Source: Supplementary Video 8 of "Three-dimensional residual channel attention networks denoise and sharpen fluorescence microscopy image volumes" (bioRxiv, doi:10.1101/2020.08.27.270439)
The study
The authors adapt a residual channel attention network (RCAN) to 3D image volumes and test it on several microscopes. For this part, the network was trained on matched low-signal confocal and STED volumes of fixed mouse embryonic fibroblasts (MEFs) stained with SiR-DNA, then applied to live cells.

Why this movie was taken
It is an additional live example of nuclei for comparing input and network output. Live MEFs, no genetic or drug treatment mentioned, are stained with SiR-DNA, a far-red DNA dye, shown in grey. Left: raw resonant (fast-scanning) confocal data. Right: RCAN prediction computed from the same data, not a separate acquisition. On each side, the large upper panel is an XY maximum intensity projection and the thin lower strip is an XZ maximum intensity projection. Slices are 0.16 µm apart; one volume about every 58 s, 30 frames, printed clock 0 to 1693.6 s. Scale bar 5 µm.

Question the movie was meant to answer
How do the nuclei and their DNA staining look over time, and how do the raw and network-processed views compare in XY and XZ?

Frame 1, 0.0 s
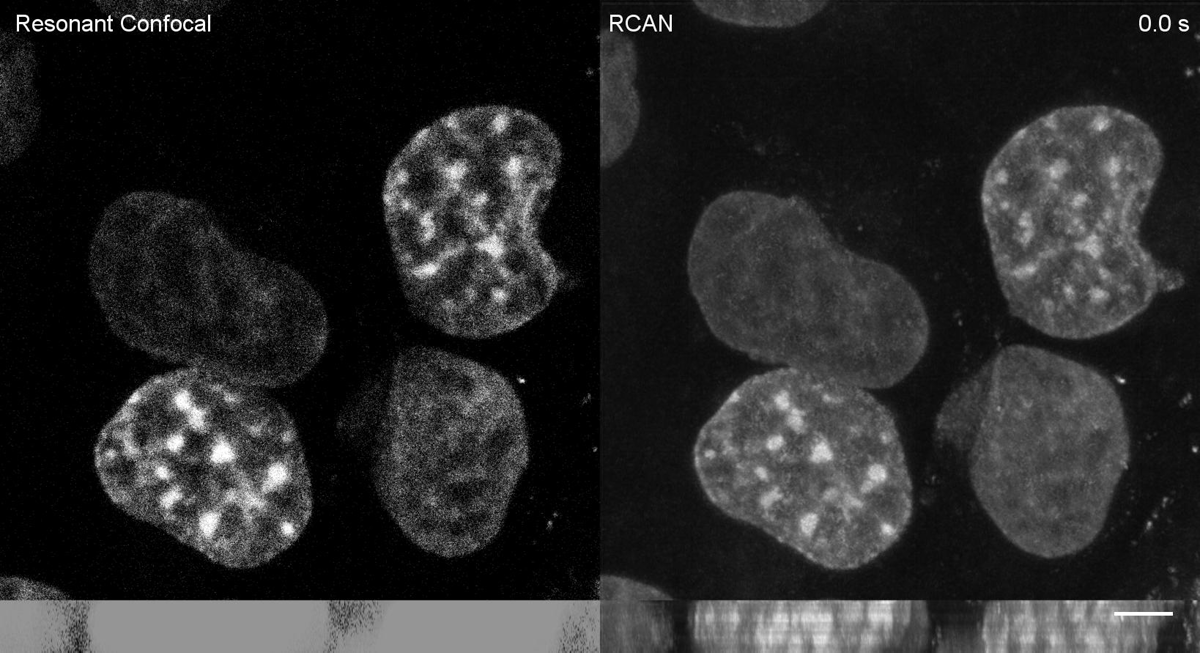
These are nuclei of living mouse embryonic fibroblasts, all in interphase: each has a continuous outline and decondensed chromatin, with no mitotic chromosomes. SiR-DNA binds the DNA minor groove and favours AT-rich sequence. In mouse cells the AT-rich pericentromeric satellite repeats of several chromosomes cluster into compact heterochromatin, the chromocenters (PMC5957525). Two nuclei show this clearly, with bright foci scattered through dimmer euchromatin and a thin rim that probably reflects heterochromatin at the lamina. The dark pockets between foci are probably nucleoli, which are poor in DNA.

The other two large nuclei are fainter and nearly uniform. Uneven dye uptake or efflux could explain the dimness, but it would not by itself erase the foci, so their chromatin may be organised differently; this frame cannot say. The right-hand one extends a still fainter flap beyond a sharp left margin, probably a fold or thin lobe. The upper focus-rich nucleus is deeply indented, perhaps by cytoskeleton or a neighbouring organelle, and carries a small DNA-stained protrusion beside the notch, clearer in the RCAN view.

Over 28 minutes the movie will test whether nuclear shape and chromocenter positions hold steady, and whether the network keeps them legible. Already RCAN suppresses noise in XY. In XZ it shows nuclei filling the strip from top to bottom, so the imaged slab probably cuts them; the raw strip is displayed as saturated grey and cannot be judged.

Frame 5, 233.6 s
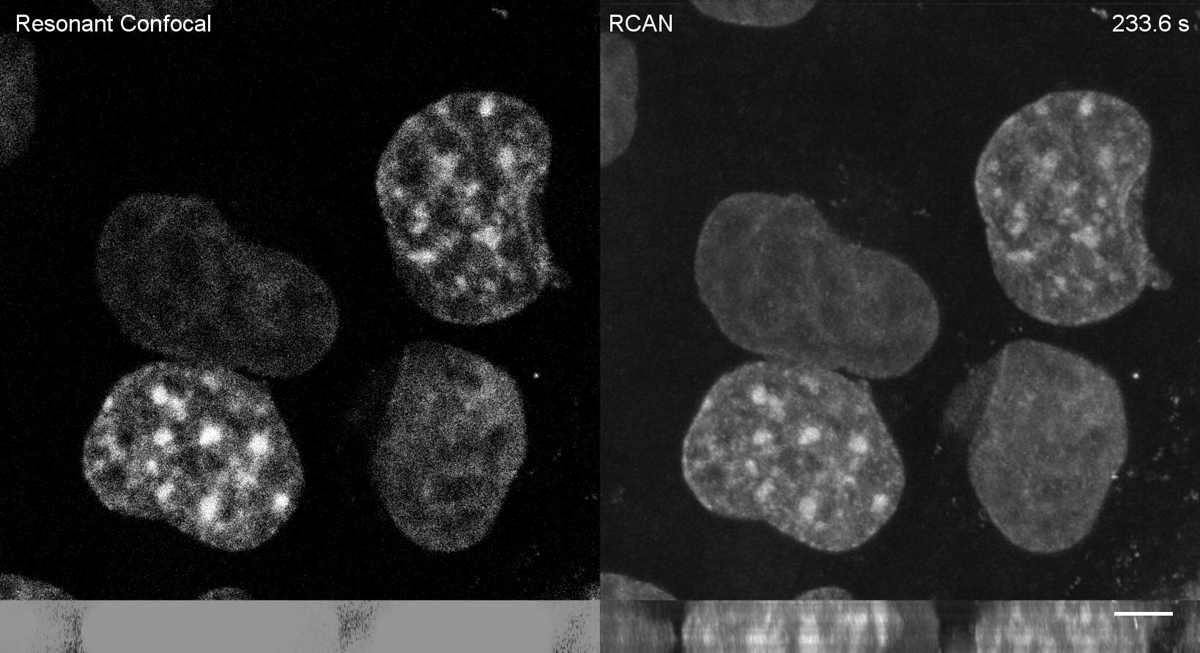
The nuclei are being moved and turned inside their cells while their chromatin keeps its arrangement. In the lower focus-rich nucleus the chromocenter pattern rotates about 11° counterclockwise as the nucleus drifts roughly 1 µm left. The foci largely keep their relative positions, as expected if heterochromatin is held within a chromatin network coupled to the lamina. The right-hand dim nucleus turns the opposite way, about 5° clockwise, and the dim nucleus above slides about 0.5 µm right. Most nuclei at the field edge barely move, although one small dim nucleus slides into view at the lower edge, so stage drift alone cannot explain this. In human foreskin fibroblasts, transverse actin fibres are proposed to turn the nucleus counterclockwise (PMC12387757). Cytoskeletal torque is a likely cause here too, but these neighbours share no common direction, and it is untested.

The envelope also yields: the lower nucleus gains a shallow concavity, and the upper nucleus's notch opens slightly, with its protrusion still attached. Forces on it have probably shifted.

Chromocenters stand out about 10% less from surrounding chromatin in both views, mostly in the first minute. Mean staining of the lower nucleus does not fall, so bleaching is unlikely; a small shift of the foci relative to the imaged depth is likelier than decondensation.

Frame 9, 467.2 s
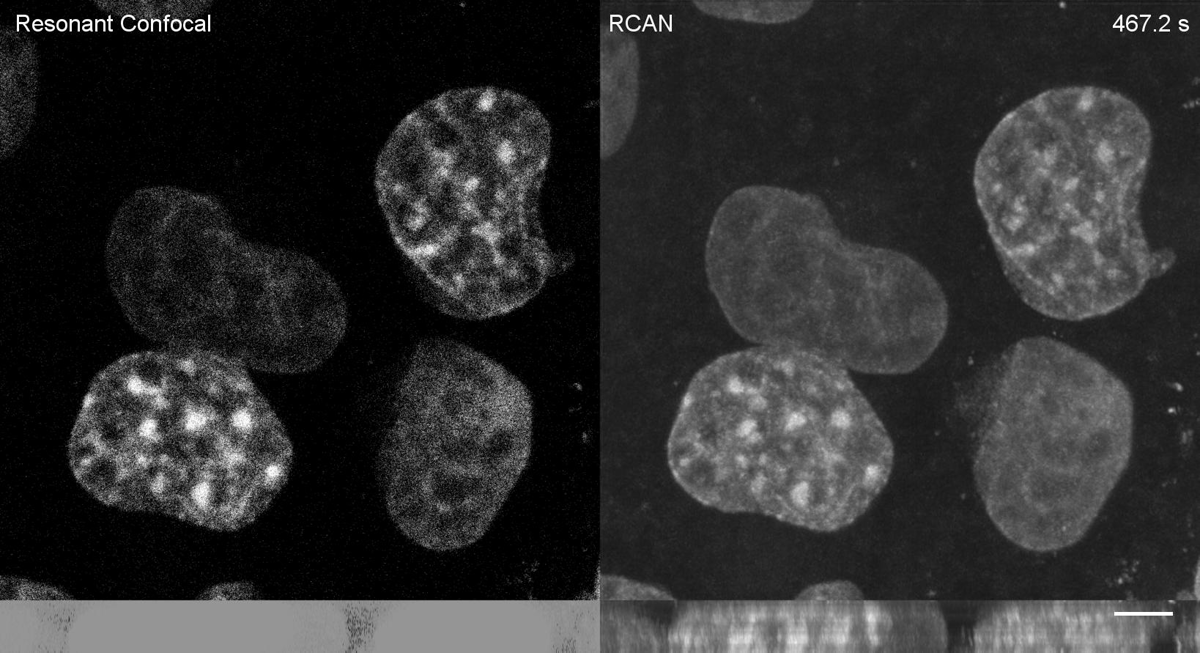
The lower focus-rich nucleus keeps turning counterclockwise, about 8° more, and is also carried nearly 2 µm up and left, rather more of it in the second half of the interval. Its chromocenters travel almost as a set, so the chromatin is being moved with the nucleus rather than rearranging inside it. The right-hand dim nucleus, separated from it by a gap, turns another 6° clockwise, and its dark pockets, probably nucleoli, turn with it. The dim nucleus above slides about 0.7 µm right, mainly earlier. Opposite turning without contact, and sliding out of step, weaken the idea that the nuclei simply roll against each other; cytoskeletal forces acting on each nucleus separately remain more likely, though no filaments are labelled.

Envelope deformation is partly reversible: the lower nucleus's concavity flattens, suggesting a relieved local load. The upper nucleus barely rotates, yet its notch looks deeper and its protrusion shifts about 1 µm toward it, still attached. The right-hand nucleus's faint flap has been fading since the start, so it may be withdrawing or leaving the imaged depth.

Chromocenters remain distinct in the raw view although RCAN shows them with less contrast. The RCAN background has risen equally inside and outside nuclei, so that softening is display, not decondensation.

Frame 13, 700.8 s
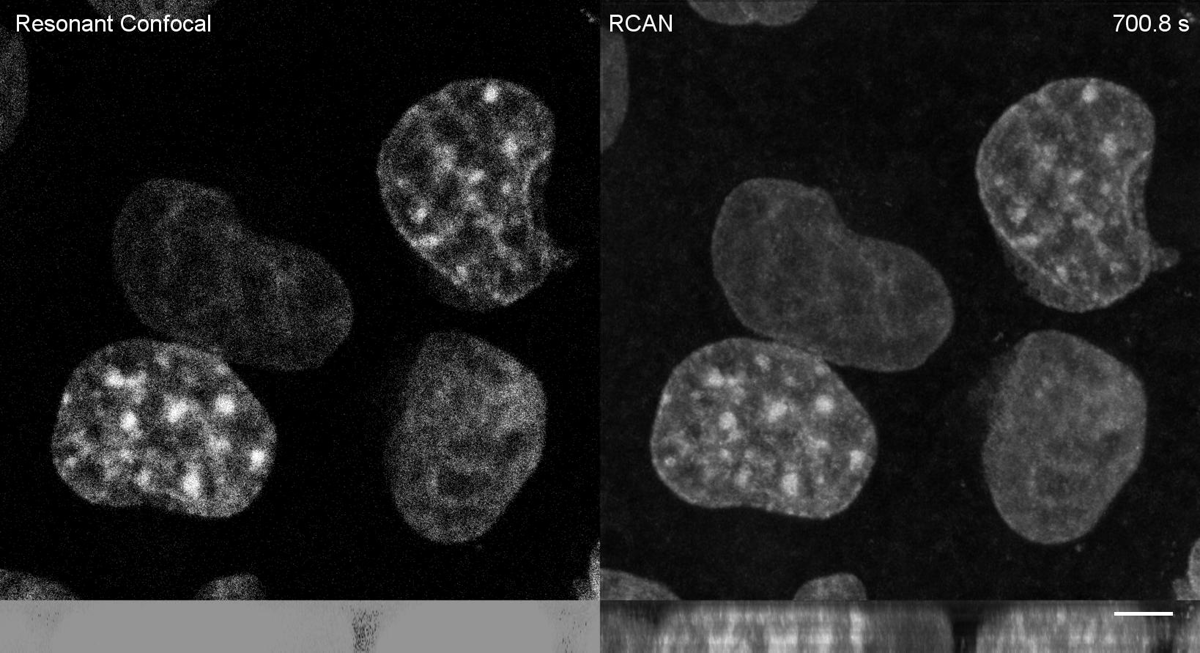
The lower focus-rich nucleus is still being turned and carried: its chromocenters rotate about 5° further counterclockwise, more slowly than at first, while the nucleus moves roughly 1.5 µm left in small steps. Its dim upper neighbour and the dim right-hand nucleus move the other way, by about 0.6 and 0.7 µm, so these sideways motions belong to individual nuclei. The right-hand nucleus adds only 2-3° to its clockwise turn, having reached about 14° from the start, and then stalls. Most nuclei also rise about 0.5 µm, which may be shared stage drift, so part of the upward travel I credited to the lower nucleus may not be its own.

The lower nucleus's concavity returns and sharpens late, so its envelope is probably under fluctuating load. Its chromocenters still move nearly as a set, to within about 0.3 µm. One member of the pair at the upper left loses its compact shape and spreads, through local chromatin motion or tilt seen in projection.

RCAN foci regain contrast as its background darkens, supporting a display cause for the earlier softening. From about 580 s the top of the RCAN XZ strip begins to darken over both columns of nuclei, a first sign that the imaged depth is shifting.

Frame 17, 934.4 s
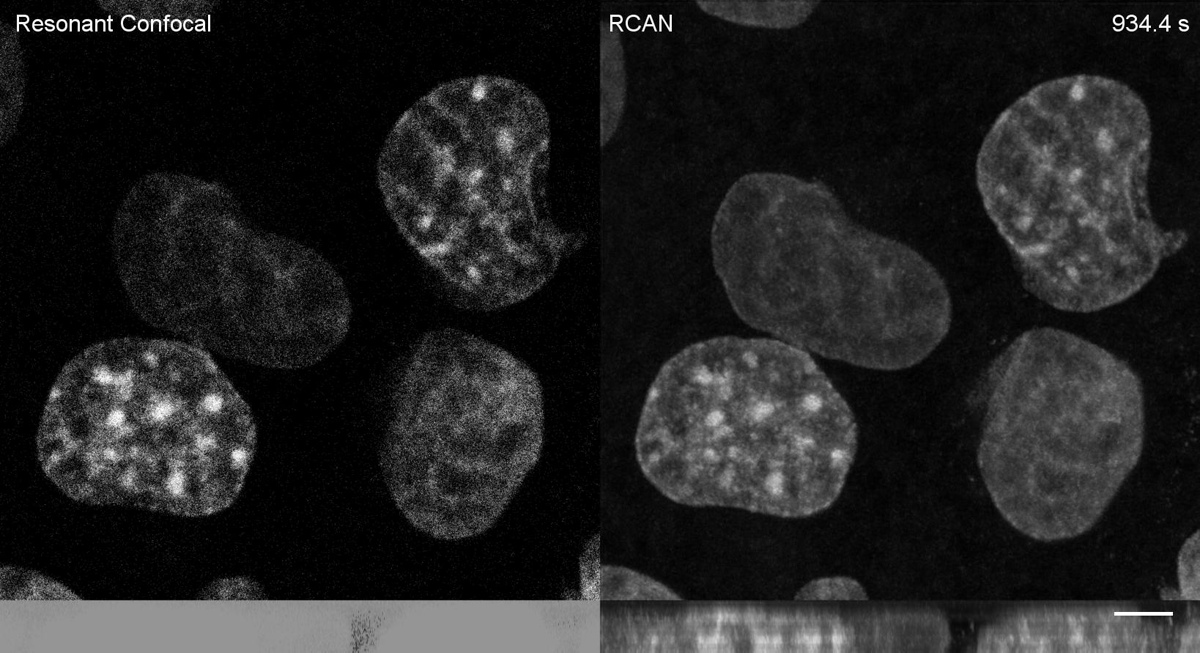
The rotation has changed hands: the upper focus-rich nucleus, which had barely turned before, now rotates about 7° counterclockwise. Its top chromocenter moves left, its lowest moves right and its left-hand foci move down. The attached protrusion travels up and outward in the same sense, while the notch persists, so envelope and chromatin probably turn largely together.

The lower nucleus has almost stopped rotating but is still carried left, by about 1.2 µm. Its chromocenters shift nearly in parallel, so translation and rotation can be uncoupled. One plausible reason is that cytoskeletal pull has become more evenly balanced across this nucleus, giving net displacement without torque. Its concavity flattens again, consistent with fluctuating load.

The dim nuclei shift by only a few tenths of a micrometre. The right-hand one now turns back by about 3°, so its direction of rotation is not fixed, and the upper one no longer slides the opposite way, which further weakens the idea of nuclei rolling against each other.

Raw staining dips by about 10% as the top of the RCAN XZ strip darkens over both columns of nuclei, so the imaged depth is probably shifting. RCAN contrast also flickers between neighbouring volumes while the foci persist, so it does not indicate chromatin compaction.

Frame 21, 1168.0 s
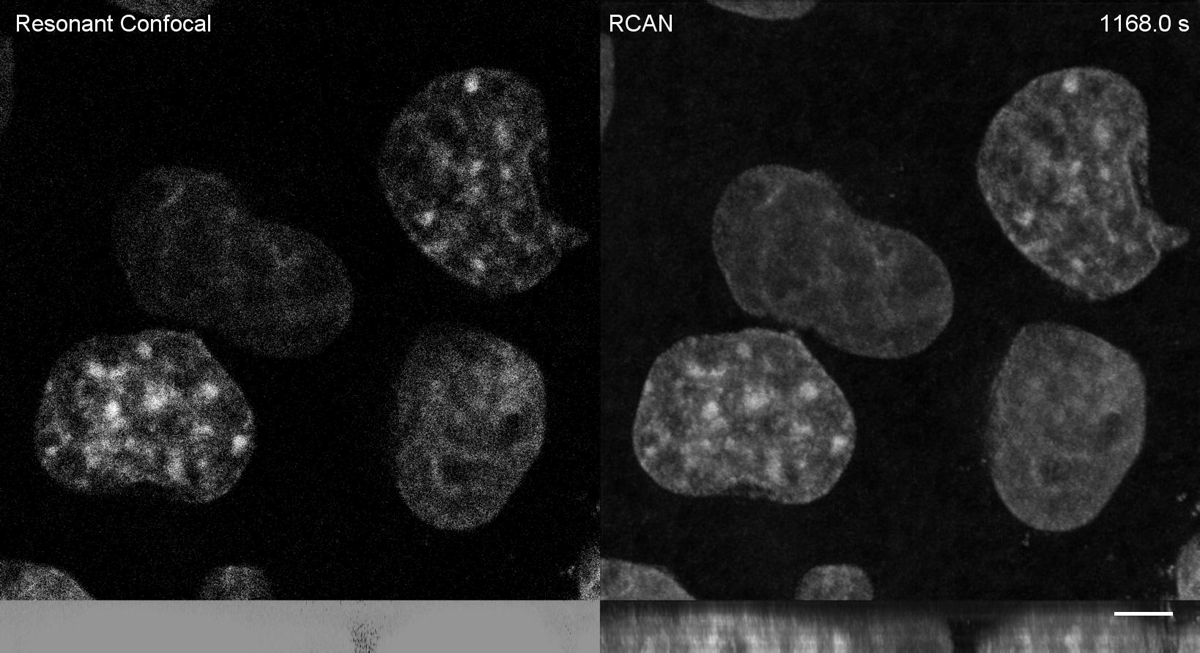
The lower nucleus is being indented along its lower edge again, while its turning and leftward travel have nearly stopped. From about 1050 s its rim forms a distinct inward arch, with dimly stained nucleus still extending beyond it, so the dent probably occupies only part of the nuclear height. A shift in imaged depth could also be exposing a different level of the same dent. Chromocenters above it keep their arrangement, suggesting that the envelope is yielding locally while the chromatin network holds.

Nuclei at the field edge also rise by roughly 0.5-1 µm, so most of the upward motion is shared drift. Beyond that, the upper nucleus rotates counterclockwise by only another 4° or so, and its protrusion stays attached beside the notch.

The nuclei are also shifting along the optical axis together. In the RCAN XZ strip the upper faces of the left-hand and right-hand nuclei recede by a similar amount while raw signal falls in all four large nuclei. This probably explains why the right-hand nucleus loses its faint left flap, why the upper nucleus's lower fringe fades and why raw foci dim. The raw signal had held nearly steady in the dim nuclei until about 600 s, which argues against steady bleaching as the main cause. None of this is evidence of chromatin decondensation.

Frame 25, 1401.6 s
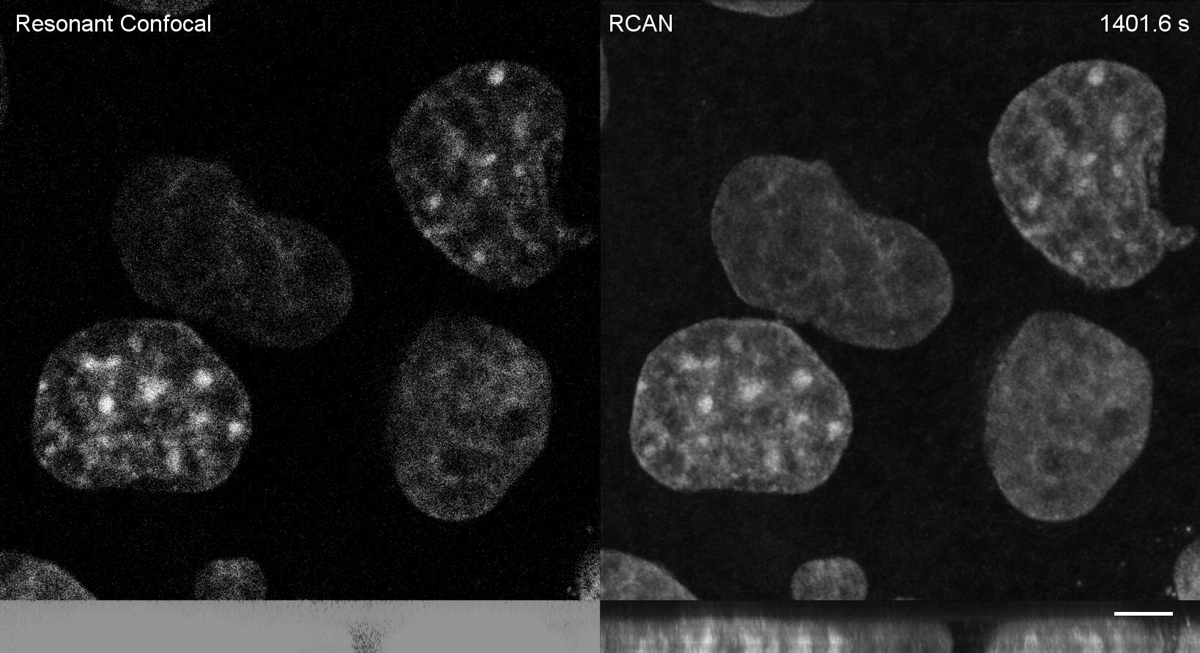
The upper focus-rich nucleus has reversed: it turns roughly 7-8° clockwise, undoing most of its earlier counterclockwise rotation. Its top chromocenter swings right while a left-hand focus rises, mostly in the first minute; after a pause, the whole nucleus steps to the right late in the interval. The protrusion remains attached beside the persistent notch. The right-hand dim nucleus also turns clockwise again, by about 5°, but later and more gradually. These reversals argue against steady one-way spinning and fit a changing balance of cytoskeletal forces, still only inferred.

The lower nucleus resumes a slight counterclockwise turn of about 4°, its right-hand chromocenters rising more than those at left. Its lower indentation relaxes to nearly flat in outline by about 1285 s, suggesting again that the dent is reversible, while the foci keep their arrangement. The upward shift of about 0.8 µm in the large nuclei is mainly drift.

At 1343 s raw signal brightens in all four large nuclei just as the RCAN XZ strip lightens at its top, then both fall again. Bleached dye would not recover this way across every nucleus, so a shared axial shift is the likeliest cause. The right-hand nucleus's flap shows only as a faint trace at 1285 s and is gone again by the end.

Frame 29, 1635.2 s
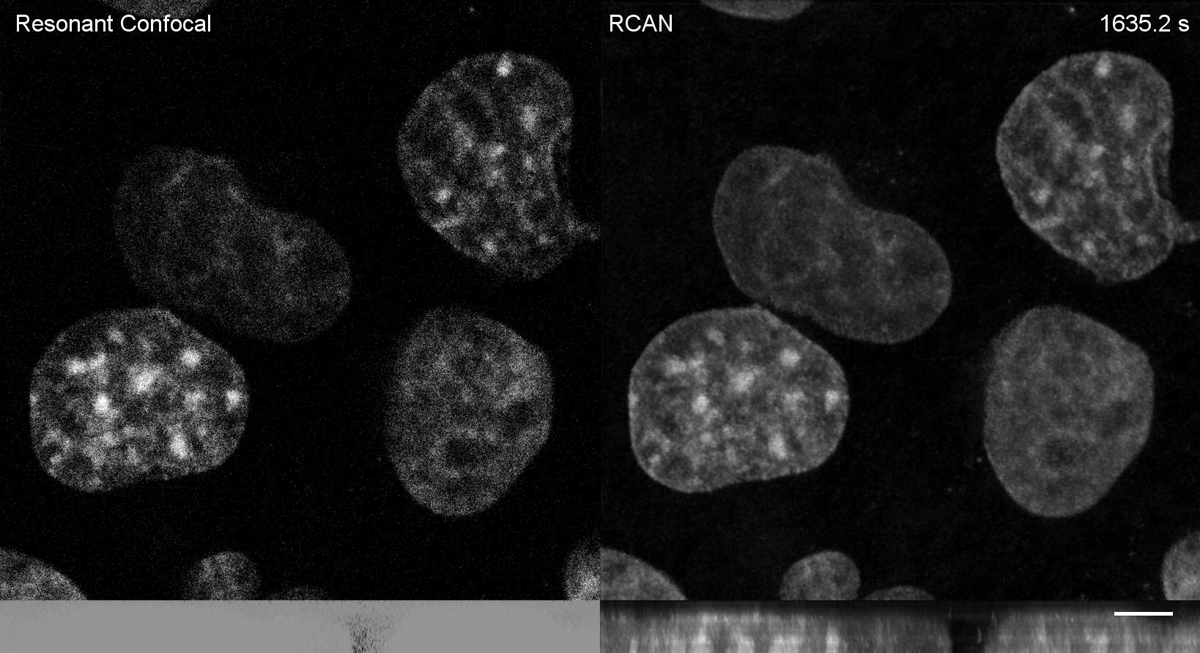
The lower focus-rich nucleus has gone back to turning in earnest, about 12° counterclockwise and mostly after 1460 s, so its earlier near-standstill was a pause. Its right-hand chromocenters rise while the upper-left pair moves left and, relative to the shared upward drift of roughly 0.6 µm, sinks. The lower rim tilts up on the right in the same sense, so envelope and chromatin turn together, as expected if the chromatin is anchored to the lamina.

The upper focus-rich nucleus now does the opposite: its foci shift about 0.8 µm right, almost in parallel, with little rotation. Its protrusion is still attached, but the tip now runs off the field. The two dim nuclei barely move sideways, so this is not stage motion. Intermittent, uncoordinated torque on each nucleus fits changing cytoskeletal pull, still only inferred.

The lower nucleus's bottom chromocenter brightens as the dark top of the RCAN XZ strip narrows and raw signal recovers by roughly a tenth or more in most of the large nuclei. A shared axial shift is likelier than chromatin compaction, since the other foci persist in place.

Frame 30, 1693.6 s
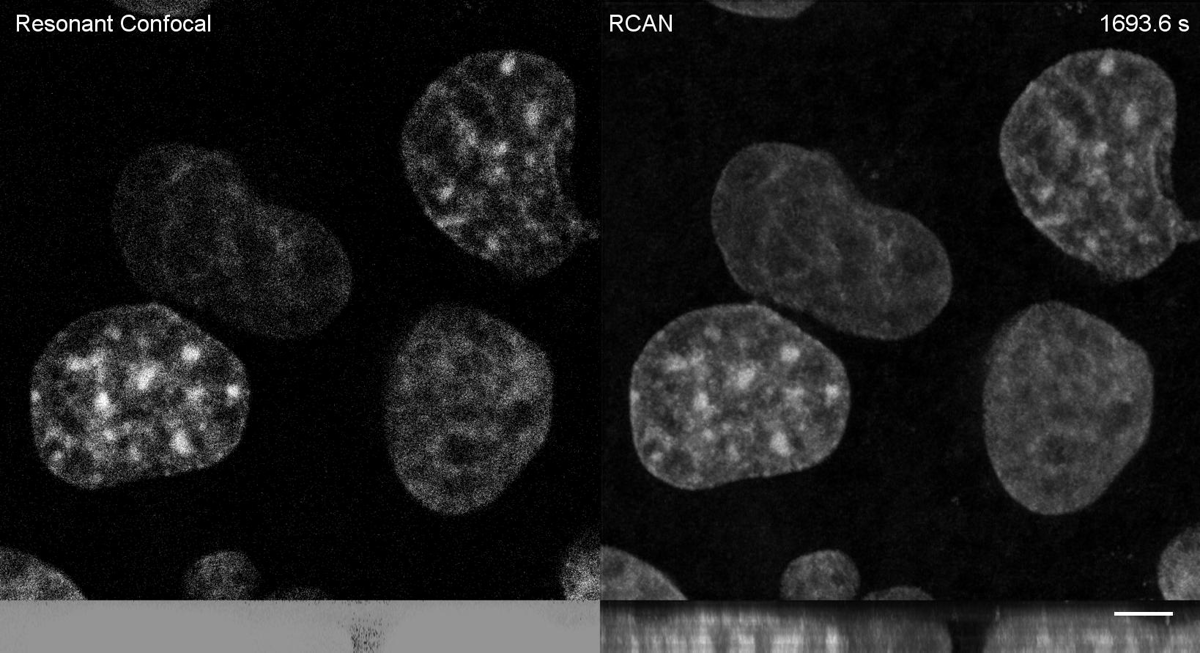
The upper focus-rich nucleus is still being carried right, by about 0.3 µm in this minute. Its chromocenters move nearly in parallel and its left rim follows; the protrusion is still attached, but its tip lies outside the field, so its own motion cannot be followed. The dim nuclei show no matching sideways motion. The lower nucleus turns only another 1° counterclockwise, its right-hand chromocenter rising more than those at left, a continuation of the earlier turn but close to the measurement limit. The shared rise of 0.2-0.3 µm is mainly drift.

Across 28 minutes these interphase nuclei turned, shifted and flexed independently, while most chromocenters kept their arrangement. That fits chromatin mechanically coupled to the envelope and moved by fluctuating cytoskeletal forces, though neither lamina nor cytoskeleton is labelled. The right-hand dim nucleus ended about 15° clockwise of its start, opposite to the lower focus-rich nucleus, so the turning has no common direction. The same major foci appear in raw and RCAN XY views, with rims and dark pockets easier to follow after processing. RCAN's depth structure remains unverified because the raw XZ strip is saturated.

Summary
These interphase nuclei behave as mechanically flexible bodies: their chromocenters, the clusters of AT-rich pericentromeric DNA favoured by SiR-DNA, keep their arrangement while each nucleus is turned, carried and dented. The lower focus-rich nucleus turned about 43° counterclockwise over 1693.6 s. Most of this came in two bouts, about 24° before 700 s and 13-14° after 1460 s, with only slow turning between. It also moved about 6 µm left, mostly before 1050 s, and its lower edge indented and relaxed repeatedly. Spacing between its major foci changed by typically less than 0.5 µm, as expected if chromatin is a connected network anchored to the lamina. The upper focus-rich nucleus rotated about 11° counterclockwise from about 700 s, reversed most of it after 1168 s, then shifted right, while keeping its notch and protrusion. The right-hand dim nucleus turned about 15° clockwise, mostly before 600 s, and the upper dim nucleus slid about 2 µm right with little lasting rotation. Shared upward motion of roughly 4 µm is probably mostly drift. Fluctuating cytoskeletal forces acting through LINC complexes could drive the individual motions, but neither was labelled.

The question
The movie answers this partly. In XY, nuclei remain intact and interphase, and two keep distinct chromocenters from 0.0 to 1693.6 s. The same major foci appear in both views at 0.0, 467.2, 934.4, 1401.6 and 1693.6 s. RCAN suppresses noise and makes rims, the protrusion and faint margins easier to follow. Its focus contrast is below raw throughout, most of all when its fluctuating background is high, as around 467-584 s. Raw signal weakens mainly after about 600 s, in step with the nuclei's upper faces receding in the RCAN XZ strip and with a shared partial rebound at 1343 s. An axial shift therefore explains much of the loss, and any bleaching is secondary. In XZ, RCAN shows nuclei with vertically streaked interiors, cut by the slab, but the saturated raw strip prevents comparison. Without a high-signal live reference, the movie cannot establish that RCAN's fine detail is accurate.

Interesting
First, nuclei rotate in separate bouts, with pauses and reversals, and neighbours turn in opposite directions. In human foreskin fibroblasts, actin fibres are proposed to drive counterclockwise rotation (PMC12387757); here there is no shared handedness. Torque may switch as actin or microtubule pull changes. The motion is clear; its cause is uncertain. Imaging actin, microtubules and DNA together, with acute drug treatment or LINC disruption, would test it.

Second, the two dim nuclei lack the bright chromocenters of the others throughout. This could reflect a different chromatin state, cell type or even species contamination. An interphase neighbour in the paper's recording of dividing MEFs (Supplementary Video 7) also shows only one or two weak foci, so such nuclei may not be rare in these cultures. Dye uptake could explain the dimness. Fixed-cell DAPI, major-satellite FISH and H3K9me3 staining would distinguish these.

Third, the upper nucleus keeps a DNA-stained protrusion beside its deep notch for the whole movie, although its tip leaves the field at the end. It could be a herniation at weakened lamina, or a lobe shaped by a neighbouring structure; an attached micronucleus remains possible. Other mouse nuclei bud micronuclei when chromocenters are disrupted (PMC5957525), but this nucleus keeps its chromocenters. Lamin A/C and B1 staining, an NLS reporter for envelope leakage and a centrosome marker would help decide.

